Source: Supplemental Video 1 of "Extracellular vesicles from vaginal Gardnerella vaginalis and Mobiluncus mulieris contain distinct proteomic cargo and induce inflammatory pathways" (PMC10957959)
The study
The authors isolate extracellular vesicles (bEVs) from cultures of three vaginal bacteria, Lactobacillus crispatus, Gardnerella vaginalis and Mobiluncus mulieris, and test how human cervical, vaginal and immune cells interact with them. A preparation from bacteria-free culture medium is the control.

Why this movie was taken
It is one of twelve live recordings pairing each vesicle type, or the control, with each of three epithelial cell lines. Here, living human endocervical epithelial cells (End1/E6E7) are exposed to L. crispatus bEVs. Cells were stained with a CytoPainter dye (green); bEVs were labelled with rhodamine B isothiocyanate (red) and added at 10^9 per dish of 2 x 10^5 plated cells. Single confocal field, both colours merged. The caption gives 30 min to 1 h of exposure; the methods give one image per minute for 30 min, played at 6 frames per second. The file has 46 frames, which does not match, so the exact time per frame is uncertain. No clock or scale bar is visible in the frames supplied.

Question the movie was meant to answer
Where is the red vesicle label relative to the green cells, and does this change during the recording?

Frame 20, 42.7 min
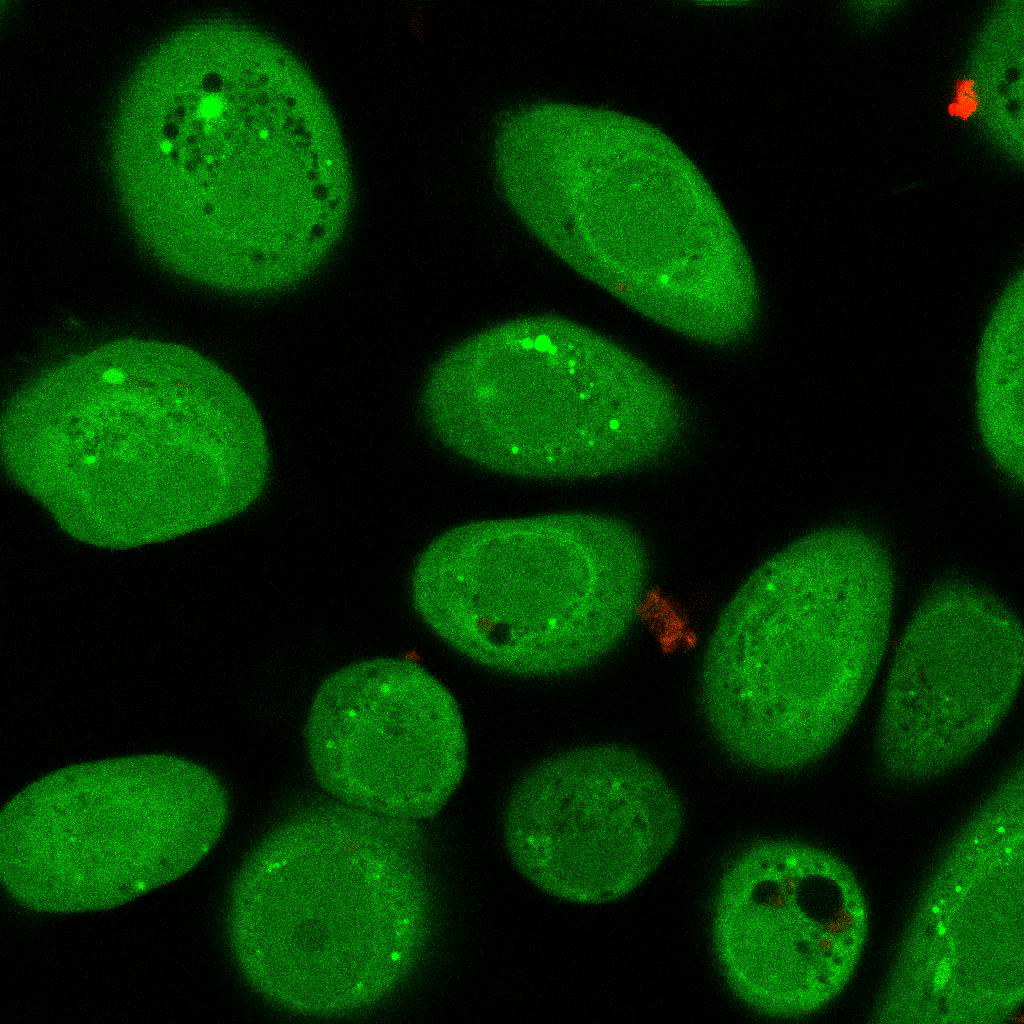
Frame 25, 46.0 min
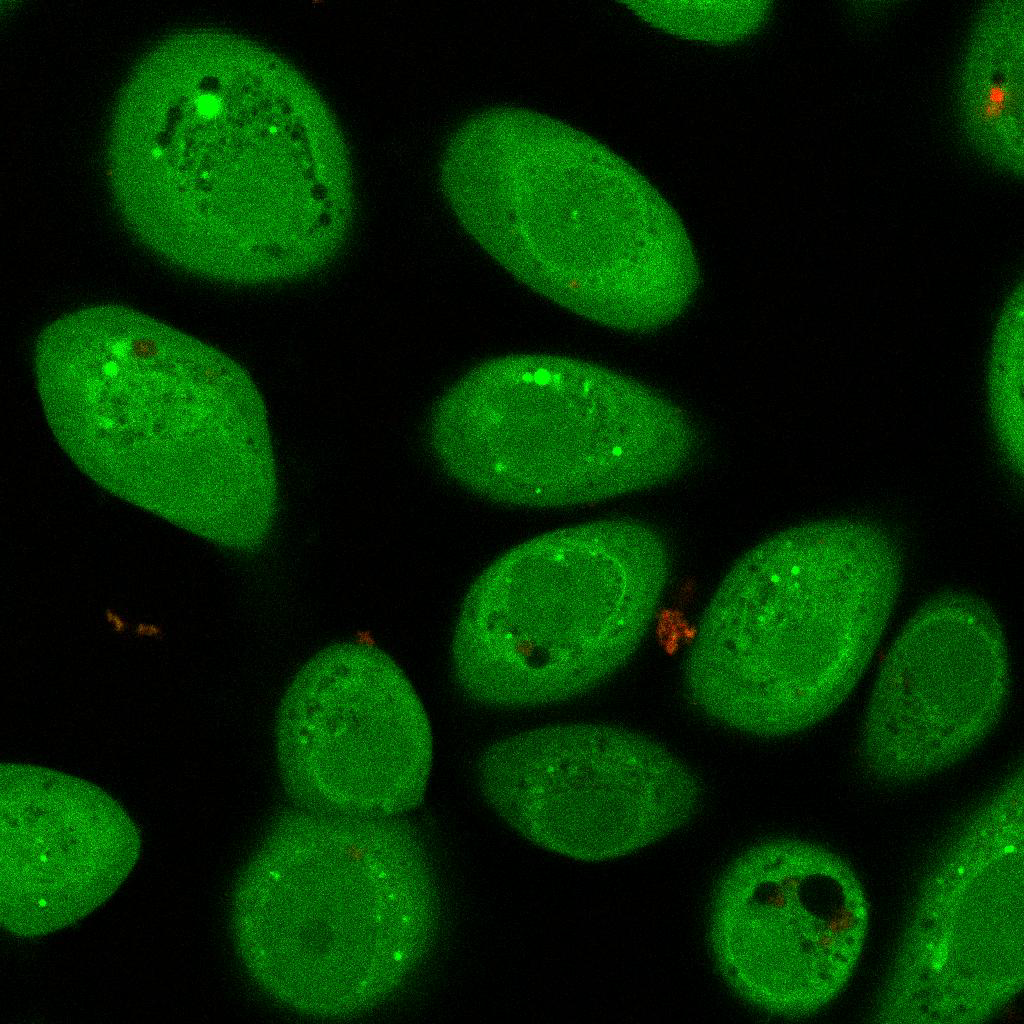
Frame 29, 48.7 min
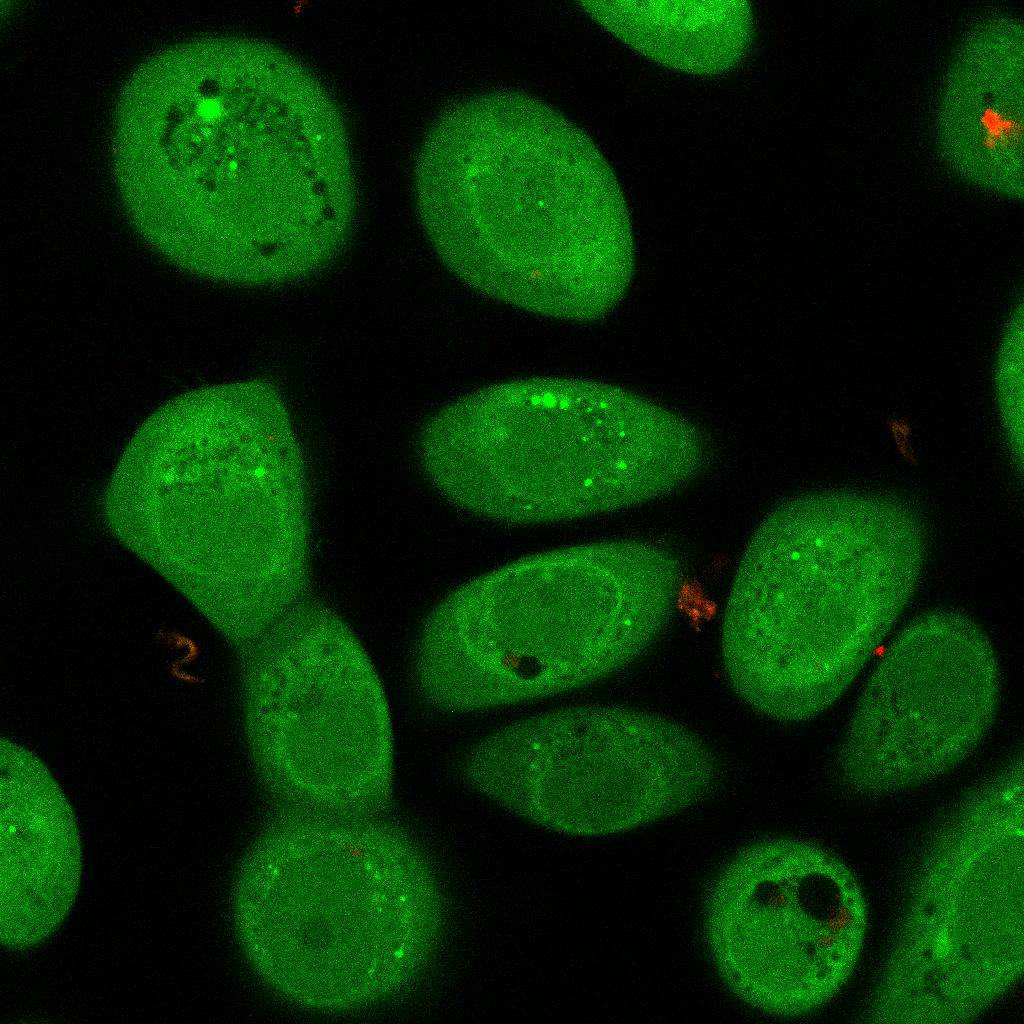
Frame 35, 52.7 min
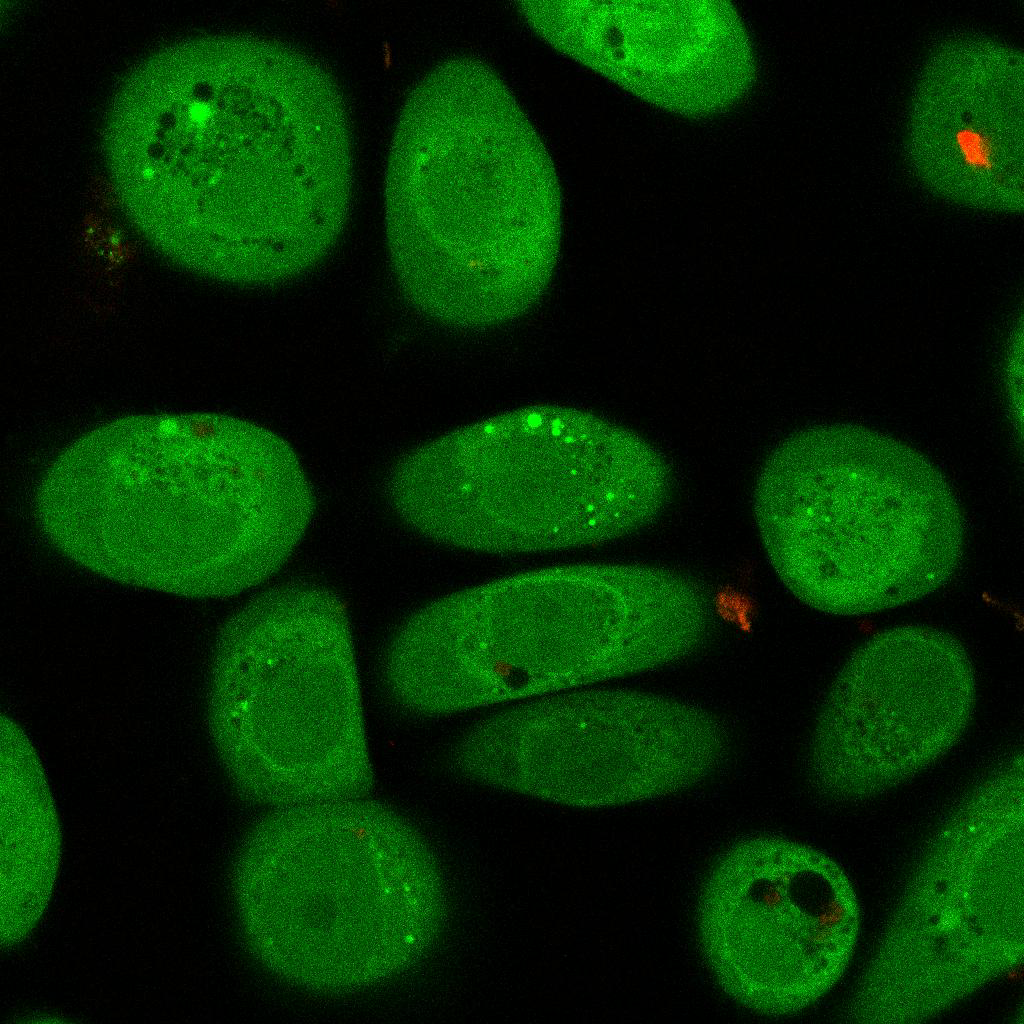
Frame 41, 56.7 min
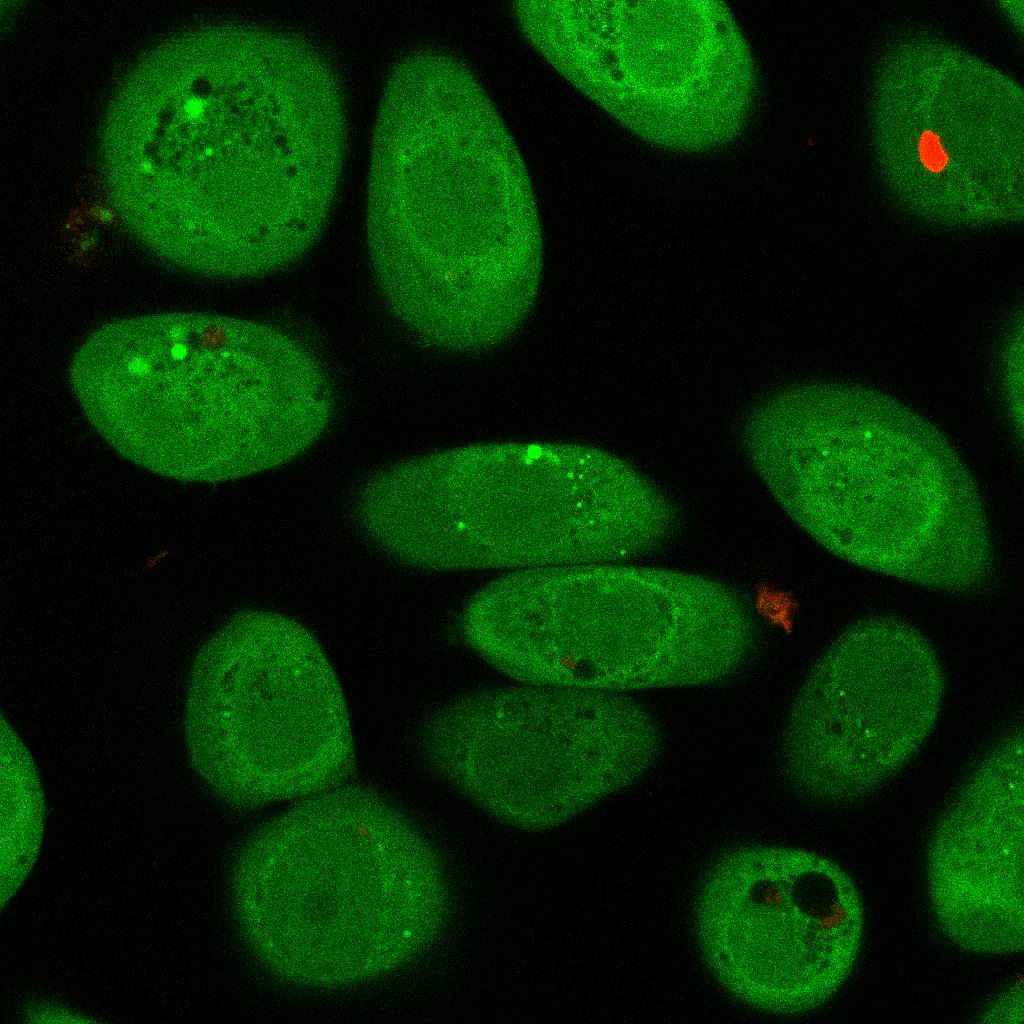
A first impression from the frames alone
A micrometre-scale rhodamine clump appears to be enclosed and compacted into a smooth body inside one endocervical cell. Frames: the clump is lobed and outside the cell until about 41.3 min, overlaps the rim from 42.0 min, lies within the outline after 44.0 min, is irregular again at 48.7-52.0 min, and is a smooth compact oval from 54.0 min. It then keeps its form to 60.0 min in a sharp CytoPainter gap while the cell moves. Knowledge: coated-pit endocytosis cannot enclose an object this large; phagocytosis-like uptake or macropinocytosis can. Inference: non-professional epithelial cells may take vesicles as aggregates, so a rare aggregate event could carry more cargo than many single-vesicle entries. The change from lobed to smooth is the least explained part; it could be membrane tension around a phagosome, compaction, or a lobed object turning to show a smooth section.

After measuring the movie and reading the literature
One epithelial cell seems to swallow a clump
In one of six followed clumps of dyed bacterial material that touched human cells, the clump, about three micrometres long, ended as a smooth oval ringed by cytoplasm in the single plane filmed; the cell may have swallowed it, but a sealed compartment and active compaction were not tested.

No z-stack, membrane marker, outside-only quencher or inhibitor exists for this event, so whether the compartment is sealed, and how it formed, cannot be tested here. The case is one event: of six tracked clumps that touched a cell, one passed from outside to inside a cell outline.

That clump is lobed and outside the cell until about frame 17, crosses the rim at frames 19-24, and ends as a smooth oval of about 2.9 by 1.9 micrometres (scale estimated). At frames 36-46 it lies 3-4 micrometres from the nearest edge, with cytoplasm on every in-plane side.

The first reading dated enclosure too early. A clump that displaces cytoplasm should leave a gap in the green dye. At frames 22-24 and 33-34 there is none (ratio 0.99-1.08); the gap deepens only from frame 36, reaching 0.53. This favours enclosure or near-enclosure late in the film.

Several measurements weaken that reading. One lobe leaves focus at frame 18, the visible part shrinks to 120 pixels at frame 27 and jumps at frame 29, so the oval may be one section or fragment. A reference cell's focus holds at frames 26-29 but softens slightly over frames 31-36, as the gap begins. The body later moves further than the cell edge (58 against 38 pixels). Red is clipped, so density is unknown.

Rounding does not prove compaction by enclosure. A dim clump still between cells also becomes rounder, as does Video 7's at a rim while losing visible area; a Video 4 rim clump does the opposite.

Uptake of an aggregate into a sealed compartment is the best single explanation, at about 50%. The main rival is a pocket open above or below: macrophages hold agglomerates this way and it passes for phagocytosis in two dimensions. A dent from above or below also remains possible.

None of five other movies shows a complete repeat. The control contained no bright red in the frames measured, so it shows only that bright clumps were absent there, not that engulfment is specific.

The source paper claims rapid endocytosis in general and leaves the mechanism open; I found no description of this event. Its supplementary figure labels this field ectocervical and the caption endocervical. The nearest paper opened shows HeLa cells engulfing micrometre coacervates with stronger evidence. What is left as new is the cargo and cell type in one unproven event.

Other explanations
The first three are alternatives to the best explanation and sum with it to 100%.
1. Deep pocket still open above or below the plane, about 27%. FOR: the clump crossed the rim partly out of plane; agglomerates in macrophages lie in surface-connected compartments that pass for phagocytosis in 2D (PMC3843813). AGAINST: only that no in-plane channel is seen, which does not exclude a vertical one.
2. Clump over or under the cell, or denting it, about 18%. FOR: fits frames 22-24 and 33-34, when green is not displaced. AGAINST at frames 38-46: sharp red edge and gap to 0.53 in a plane that appears to contain the nucleus; a dent remains possible.
3. Focus or display artefact, or other, about 5%. FOR: reference-cell gradient 5.83 to 5.07 at frames 31-36; clipped red. AGAINST: neither easily gives a deepening local green gap.
The next three concern shape and identity, and are compatible with enclosure.
4. Smooth shape from rotation, another section or a lost lobe, about 50% as main cause. FOR: lobe lost at frame 18, section jump at 29. AGAINST: gradual smoothing at frames 33-38, then stable.
5. Rounding by contact without enclosure. FOR: the dim clump still between cells goes from solidity about 0.70 to 0.88 and roundness 0.32 to 0.65; Video 7's goes 0.80 to 0.94 at the rim (0.88 by frame 45) while losing area. AGAINST: a Video 4 rim clump goes from 0.88 to 0.76, another stays 0.61-0.84.
6. Precipitated label or protein, not dispersed vesicles: not excluded. Vesicles were pelleted after staining.

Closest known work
Nearest opened: PMC11558145 (passages read). HeLa cells progressively engulf >1 um peptide coacervates live, shown with z-sections, membrane dye and inhibitors. Same: non-professional cell, micrometre cargo, progressive enclosure. Left as new: only the cargo (bacterial vesicle preparation) and cell type, in one event with weaker evidence.
PMC10957959 (source, passages read): claims uptake of these vesicles; does not single out an aggregate.
PMC6036113 (passages read): H. pylori vesicle size and entry route in epithelial cells; vesicles of 20-450 nm, not an aggregate followed live.
PMC5099832 (passages read): 3.4 um microcapsules added to airway cells; cells can compress them. Synthetic cargo.
PMC3843813 (passages read): agglomerates in surface-connected compartments of macrophages; supplies the main rival.
PMC7568703, PMC4405273 (search entries only, not opened).

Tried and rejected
Summed red as a measure of material: rejected, red is clipped. Vacuole size as a focus proxy: failed its positive case (0-55 px for a clearly visible vacuole), so discarded; one reference cell's rim gradient used instead, which is a single-cell test. Entry at 44 min: rejected. Small red round body in the elongated cell as a repeat: present from frame 1, so its entry was not seen. Dim intracellular red as evidence: weak, because control cells have faint red bodies too (smoothed peak 22-32). Video 3's bright rim body: section area varies from 881 px to none and back, showing how focus alone changes apparent size. Claim that aggregates dominate cargo: dropped, not counted.

